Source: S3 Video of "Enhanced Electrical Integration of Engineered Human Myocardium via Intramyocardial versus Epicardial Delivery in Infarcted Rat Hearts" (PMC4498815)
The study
The authors make heart tissue from human embryonic stem cell-derived cardiomyocytes (H7 or RUES2 lines; which one is used here is not stated) and compare three ways of delivering these cells to injured rat hearts: dispersed cells, small micro-tissue particles, and larger scaffold-free patches.

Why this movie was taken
It is part of the in vitro description of the engineered tissues before implantation. It shows the edge of one macroscopic patch, with a 4x objective. Patches were made by seeding 10 million cardiomyocytes in a round-bottom PDMS mould, then kept in rotating suspension culture for 6-7 days before implantation; the age of this patch is not stated. The cells carry the genetically encoded calcium sensor GCaMP3 (green, brighter when calcium rises). There is a single panel: bright-field first, then the green fluorescence channel. The paper does not name the lighter and darker zones within the patch. No clock or scale bar is visible in the frames supplied, and the frame interval is not stated.

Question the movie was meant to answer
What, if anything, changes over time in the patch's shape or position in bright-field, and in its GCaMP3 signal?

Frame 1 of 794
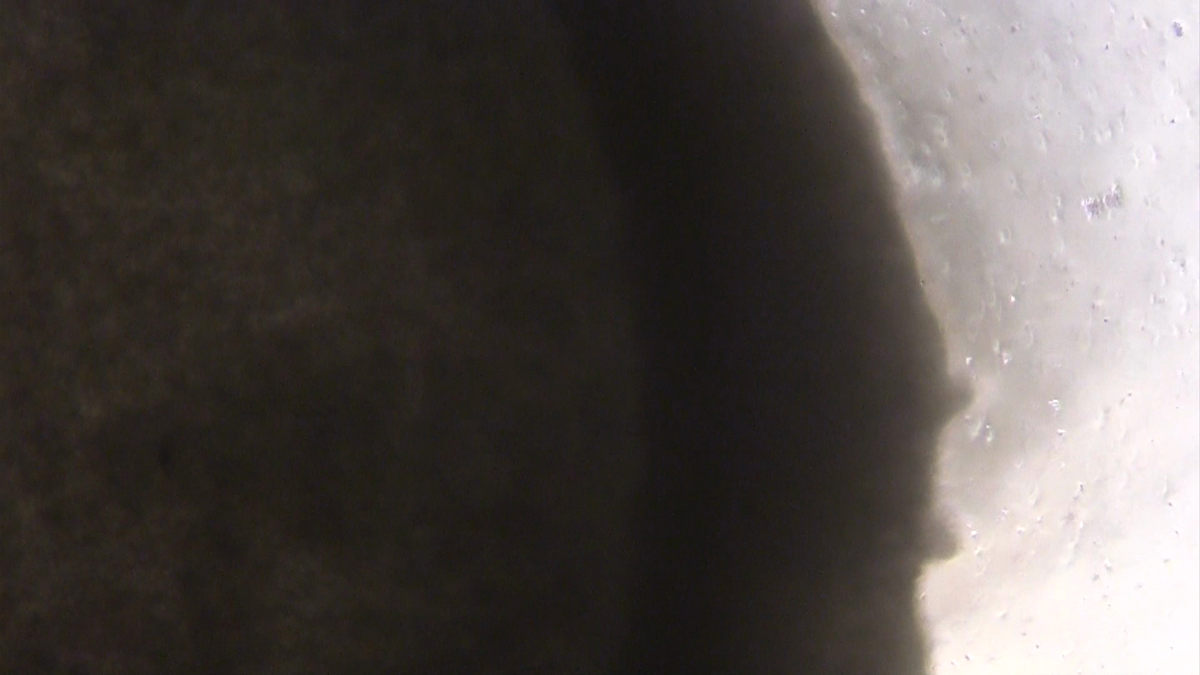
The patch is a scaffold-free piece of human heart muscle: cardiomyocytes derived from embryonic stem cells, packed together and held by their own junctions and whatever matrix they have made. In such cells generally, an action potential opens L-type calcium channels, calcium entry triggers further release from the sarcoplasmic reticulum, and calcium binding to troponin lets the sarcomeres shorten. Immature human cardiomyocytes often fire without pacing, and where gap junctions couple them, one site can drive its neighbours. The movie tests both ends of this chain: tissue movement in bright-field for contraction, then GCaMP3, whose fluorescence rises when calcium binds its calmodulin domain, for the calcium transient. If the whole edge acts together, that would argue for electrical coupling across the patch.

Here the tissue is seen by transmitted light, and it is thick and cell-dense enough to block most of it. A broad outer band transmits even less than the interior, probably because the rim is thicker or more compact; a necrotic or looser centre cannot be judged from this. The margin is smooth and cohesive apart from two small tissue buds, which will serve as landmarks for movement. One still frame cannot say whether the muscle is relaxed or shortened, and calcium is not yet reported.

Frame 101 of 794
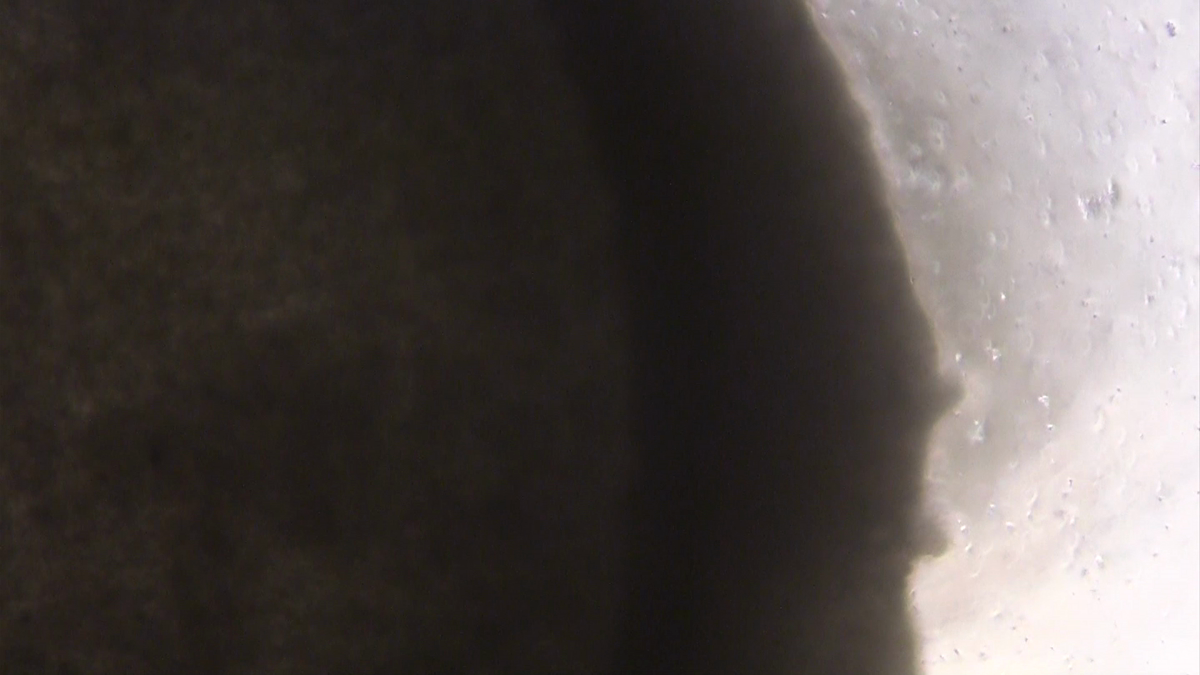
The patch beats once early in this interval. Its rim first dips slightly inward around frames 11 to 17, swings outward to a peak near frame 27, then settles back slowly over roughly the next 20 to 30 frames. Both buds and the smooth margin do this together. The excursion is small, about 2–3% of the dark outer band's width, and somewhat larger at the upper bud. Most loose particles beyond the tissue do not swing outward with it, so a shaken dish or field cannot explain it. Cardiomyocytes shortening together and then relaxing probably do, with force passed between them through junctions and matrix, although a passive rocking of the tissue could look similar.

Afterwards the patch shows no further beat. From the first frame to the last, rim, interior and most loose particles shift inward by about the same amount, so that slow, lasting movement is drift of the dish or field and not shortening. A few specks stay fixed, probably because they lie on the optics.

Which position is the contracted one cannot be told yet, because bright-field carries no calcium signal.

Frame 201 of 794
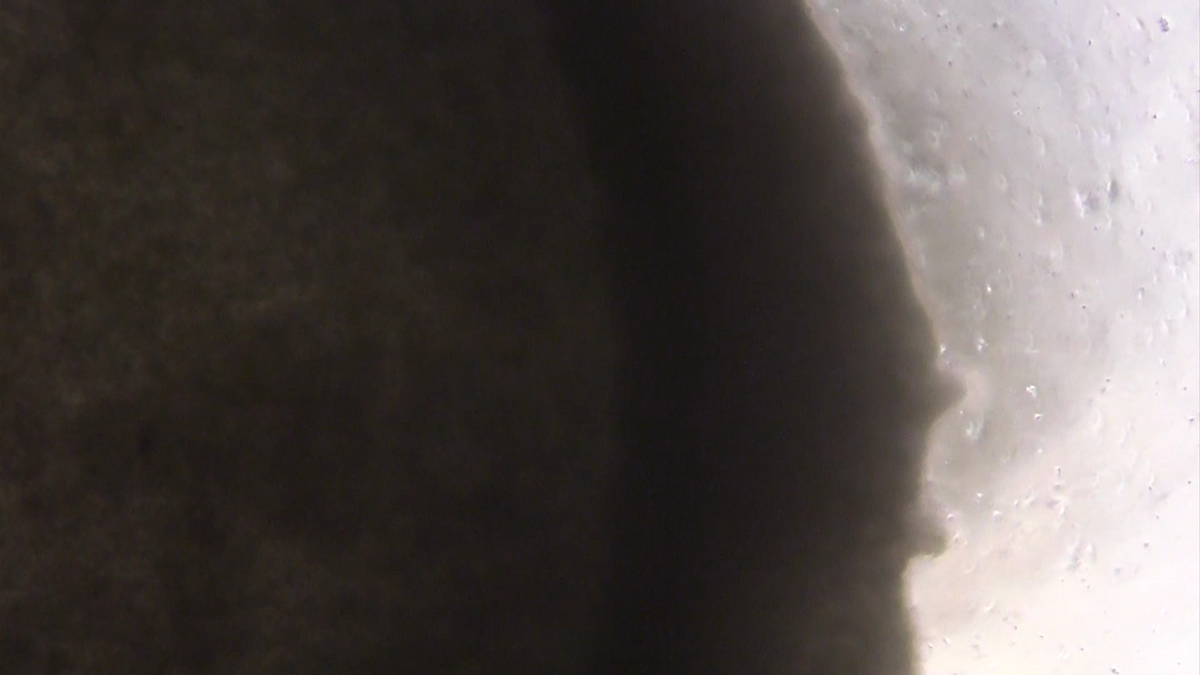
The patch beats twice more, with the same sequence each time. The rim dips inward briefly, swings outward within about 12 to 15 frames, then returns more slowly. The outward peaks come near frames 129 and 201, so these two beats are about 72 frames apart, whereas about 102 frames separated the first from the earlier beat. The rhythm is therefore repeated but not perfectly even. That is common in spontaneously firing immature cardiomyocytes, although no pacing information is given.

Each time the interior steps slightly inward while both buds and the margin move outward, and most loose particles do not join the swing. One particle close to the rim does move with it, so it is probably attached to the tissue or carried by medium that the tissue pushes. Opposite movement of rim and interior is real strain in the tissue and makes drift, or rocking as a rigid body, an unlikely cause. The interval ends at an outward peak, which is why the dark outer band looks broader at that moment.

The slow inward drift continues underneath. Which position is contracted is still unclear, and calcium is unreported.

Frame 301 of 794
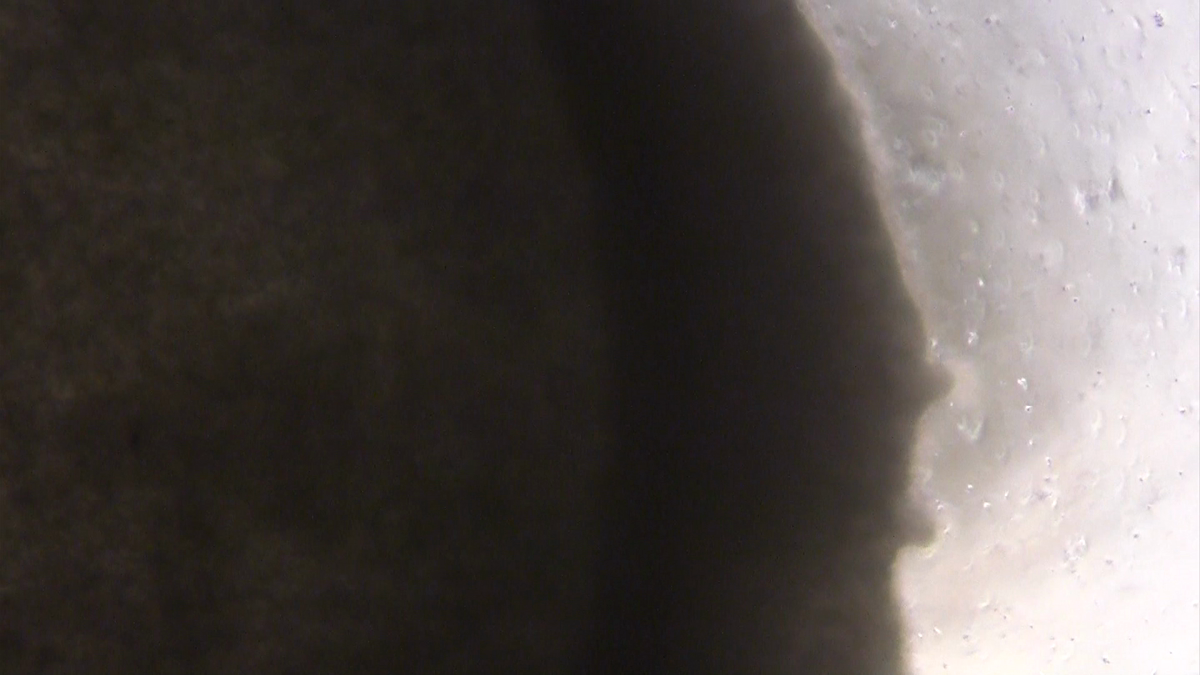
The patch completes one beat and makes another. Both buds and the margin start at the outward peak reached last time and settle back, quickly and then ever more slowly, for about 80 frames. Around frames 283 to 287 the rim dips inward again, and it reaches a new outward peak near frames 299 to 301, about 98 frames after the previous one. The upper bud is pointed when outward and blunter when withdrawn, as expected if tissue at its base is deformed and not just carried along.

During the outward swing a dark speck in the interior moves slightly inward, and most loose particles outside do not move outward, so this is strain within the muscle and not drift or a simple tilt. The same fast outward swing and slow return in every beat fits cardiomyocytes firing together and then relaxing.

Between the two ends of the interval, both near an outward peak, rim, interior and most loose particles have all shifted inward by similar amounts. That part is drift. Calcium remains unreported.

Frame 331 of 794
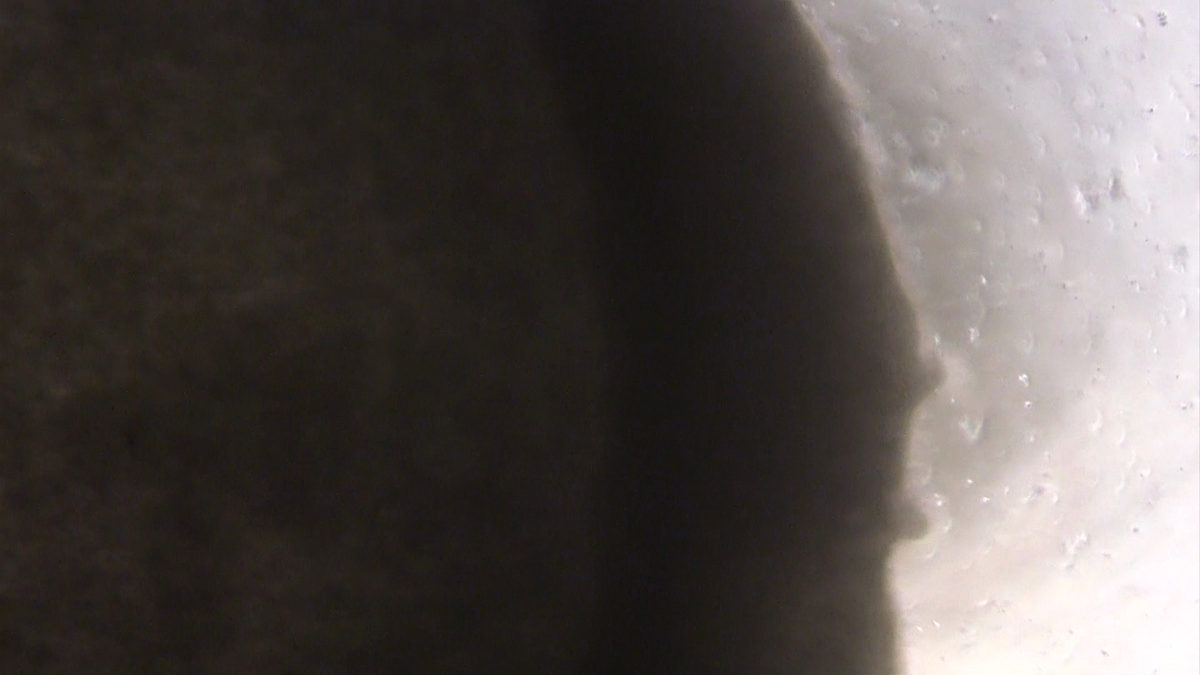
The rim muscle is returning from the outward peak of its last beat. Both buds and the margin withdraw over about 25 frames, fast at first and then more slowly, as they did after each earlier swing, while most nearby particles move inward only slightly. This inward movement is thus the second half of a beat and not a new event. The slower stroke of a cardiac cycle is often the relaxation, so the outward position may be the contracted one, but without a calcium signal the two phases cannot be assigned.

The dark speck in the interior moves inward somewhat less than the rim, so the tissue between them is recovering from strain. Any change in the distance between the buds is too small to be sure of.

Near the end, from about frame 327, tissue and particles jump back and forth together. That is a jolt of the dish or microscope, and it hides whatever the muscle does in the last few frames. Calcium remains unreported.

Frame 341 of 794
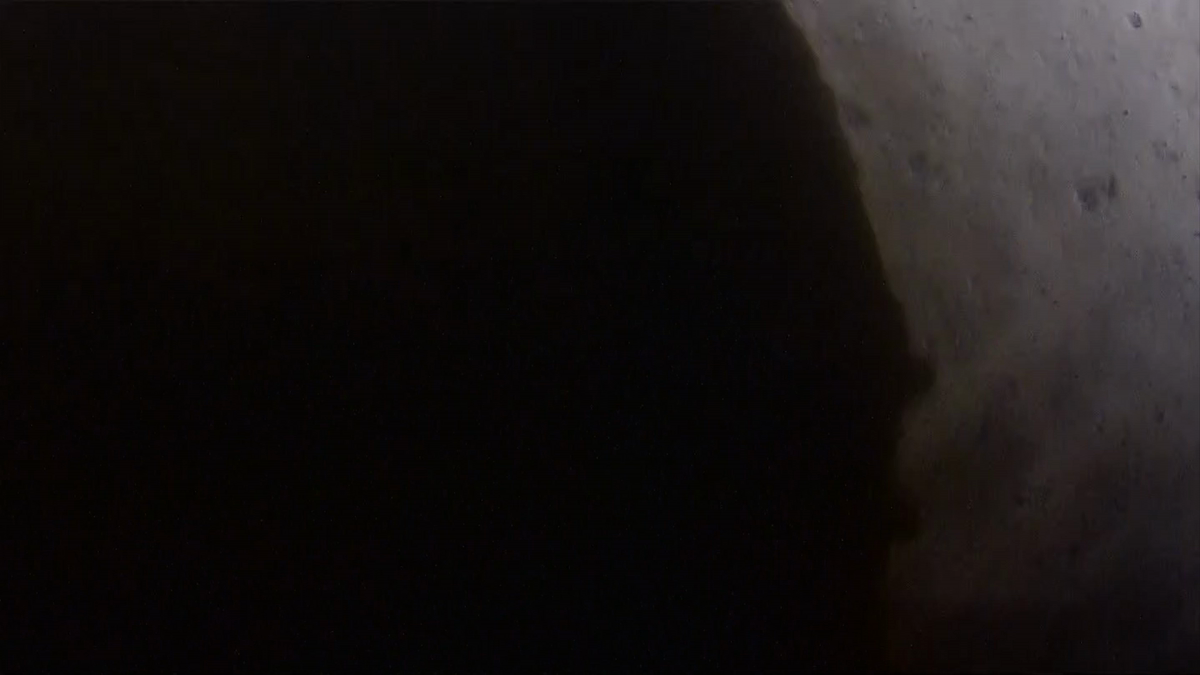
The patch shows no readable contraction of its own here, because the whole view is being shaken as the bright-field record ends. While the light is still full, both buds, the margin, the interior and the loose particles jump back and forth together and end well inward of where they began, the particles by as much as the tissue or more. A jolt of the dish or microscope explains this better than shortening, and a beat at this moment could not be separated from it.

At the end the transmitted light fades, probably for the switch to fluorescence, and the tissue becomes a near-black silhouette. The lower part of the view darkens first, in medium and tissue alike, which suggests the camera reads the image line by line. The lighter interior and dark band disappear because less light gets through, not because the tissue has changed. No GCaMP3 signal stands out from the patch yet. Until the fluorescence channel is clearly on, that darkness cannot be read as low calcium or as a silent heart muscle.

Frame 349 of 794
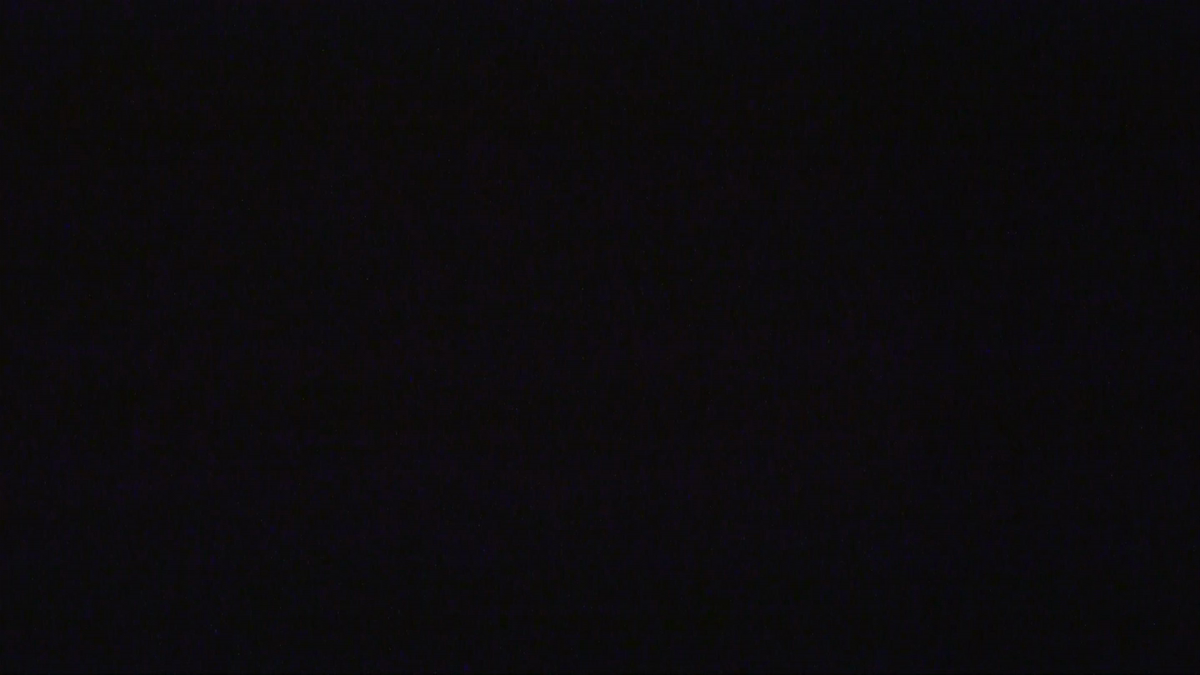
The heart tissue gives no readable sign of contraction or calcium here, because the transmitted light has now gone and nothing has replaced it. The rim, both buds and the particles in the medium have all vanished together, so this is a loss of illumination and not a change in the muscle. Even strongly brightened, the frame shows mostly noise. A slightly dimmer area roughly where medium lay outside the patch is too faint and ill-defined to count as GCaMP3 signal from the tissue.

GCaMP3 generally keeps some fluorescence at resting calcium, so a patch that was excited and well exposed might be expected to show at least a dim outline between transients. Its absence probably means the movie is between channels, although a very weak baseline below the camera's sensitivity is also possible. This darkness therefore cannot serve as a diastolic baseline, and whether the rim movements accompany calcium transients remains untested.

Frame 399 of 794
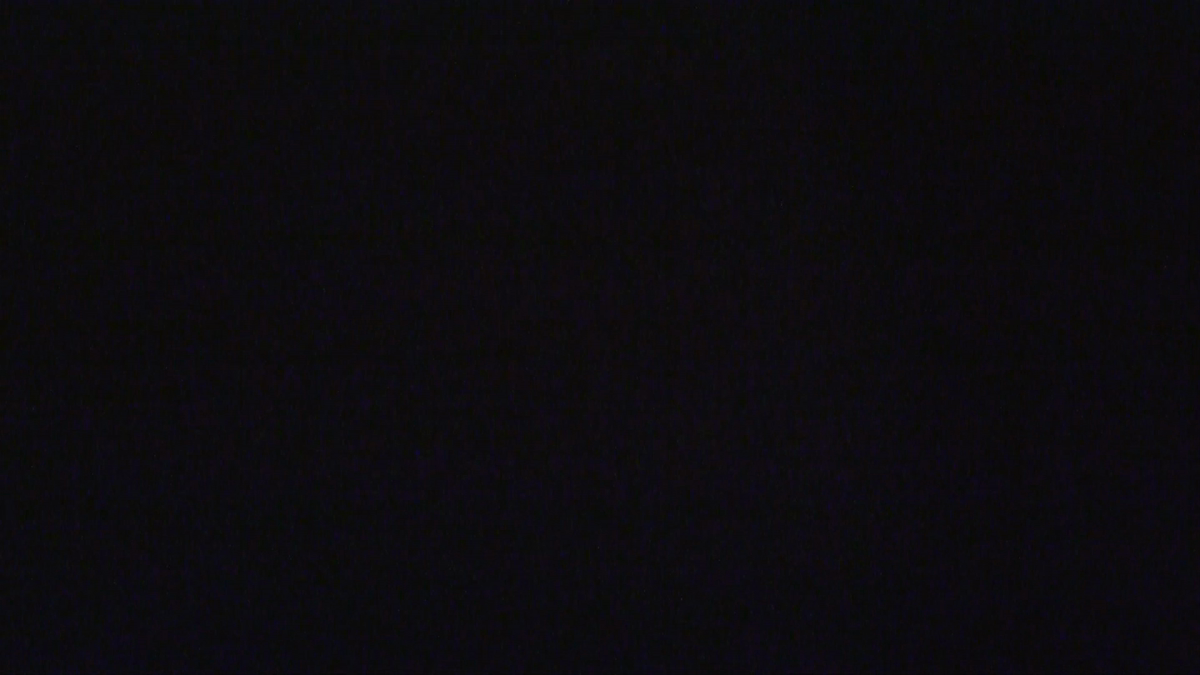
The patch becomes faintly visible again, but this is not a readable GCaMP3 signal. From near darkness the tissue brightens up to a curved margin over about 15 frames, holds an almost constant level for about 30 more, and then is lost within a few frames, while the medium stays dim. A calcium transient would be expected to peak and decay, not to sit on a flat plateau and switch off. The faint light is also not confined to the emission band of a green-emitting sensor: the patch exceeds the medium at least as clearly at longer wavelengths.

The likeliest source is weak stray light scattered back by the dense tissue, made visible as the camera raised its gain in the dark, and then cut off as the microscope was switched. Some autofluorescence is also possible.

The dim plateau therefore says where the tissue is, not what its calcium is doing. Rim and interior brighten together because the light is shared, so this gives no evidence for electrical coupling. The image is too noisy to judge beating at the margin, and the link between calcium and contraction remains untested.

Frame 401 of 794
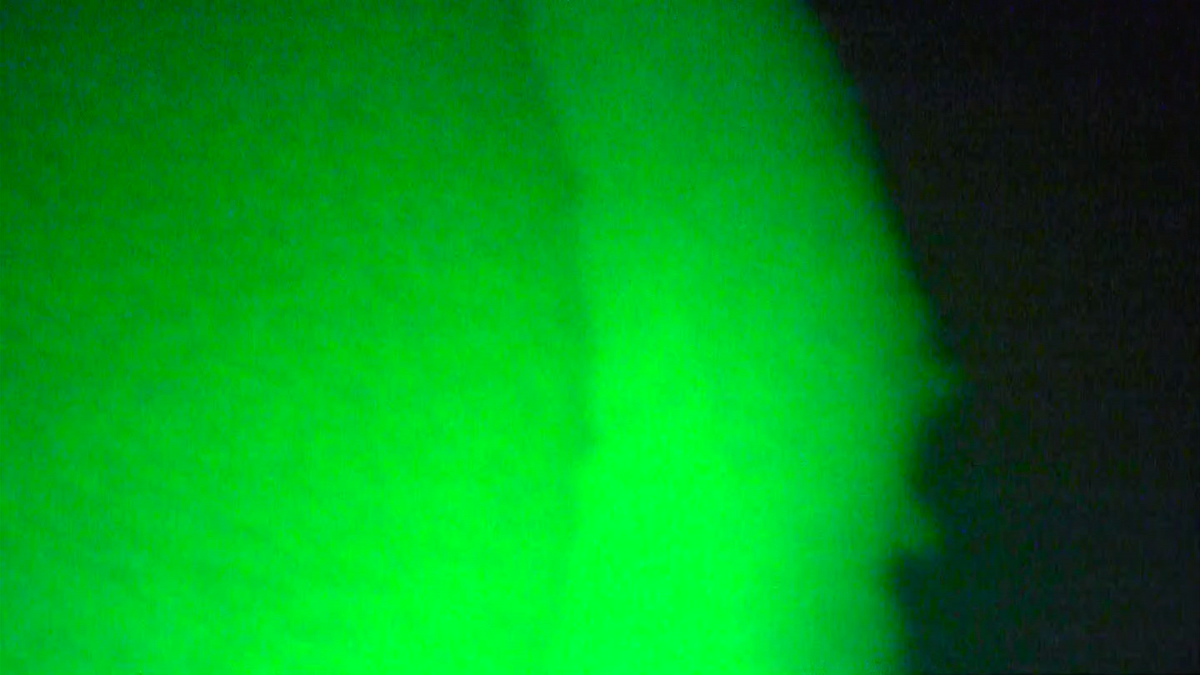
The cardiomyocytes now fluoresce strongly throughout the visible patch, but this sudden onset is probably the excitation light being switched on, not a calcium upstroke. The tissue goes from near black to bright almost at once, in rim, buds and interior together. In neonatal cardiac myocytes GCaMP3 takes about 60 ms to rise during a beat [PMC4630588], which is likely longer than this, although the frame interval here is unknown.

The signal does show that sensor-bearing cells fill the rim, both buds and the interior, so this is the first frame in which the patch's own GCaMP3 can be seen. The outer band, densest in transmitted light, is brighter than the neighbouring interior, which fits more cells in depth; higher calcium there is unproven. The lower part is brightest, but the cell-free medium beside it is graded the same way, so this is more likely light arriving partway through a line-by-line camera readout than a regional calcium difference. A real transient must now appear as a change from this level.

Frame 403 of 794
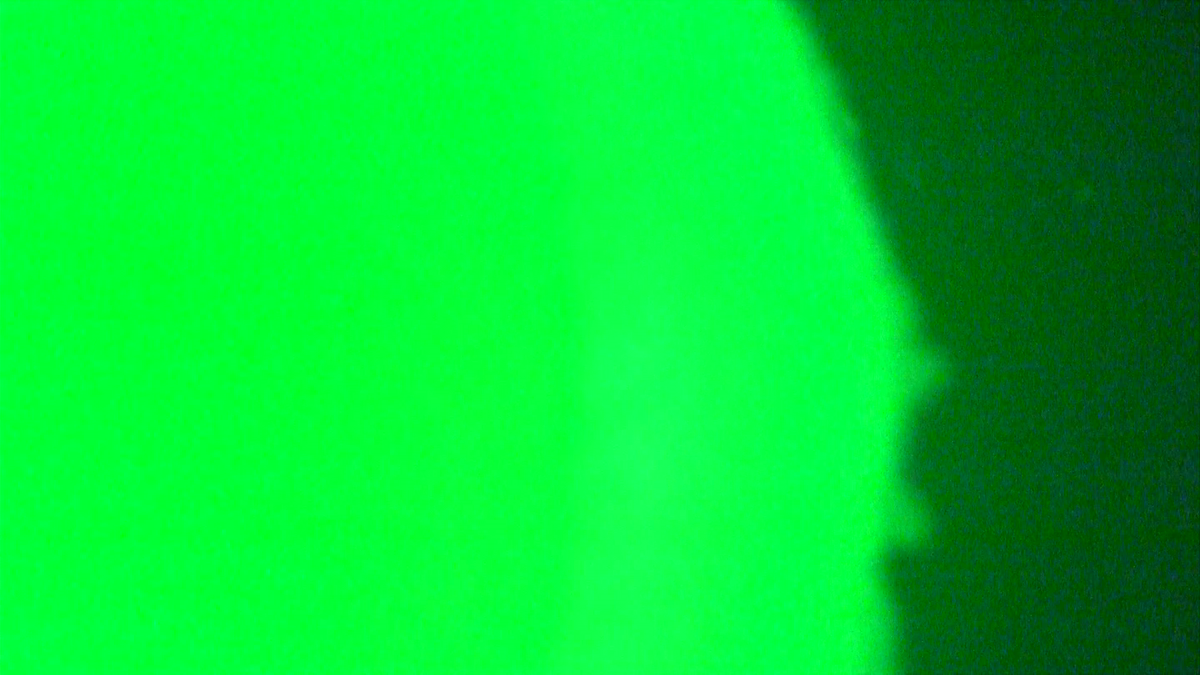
The patch's GCaMP3 signal is now much brighter, but most of this rise is probably still excitation or exposure reaching full level, not calcium flooding the cytosol. The cell-free medium brightens as well, which the sensor cannot explain, though glare from brighter tissue may add to it. A simultaneous calcium upstroke could be hidden, because most of the tissue is at the camera's ceiling and the contrast between outer band and interior has nearly gone. The lower part no longer outshines the upper, as expected if that difference came from light arriving partway through a camera readout.

The rim also lies farther inward, most clearly along the upper margin and less at the buds. Brightening alone would make the edge seem to spread outward, so this shift is probably real. Cardiomyocytes shortening could cause it, but with no trackable particle and no readable interior a jolt from switching channels could too, and the view was already being shaken when the bright-field light went out.

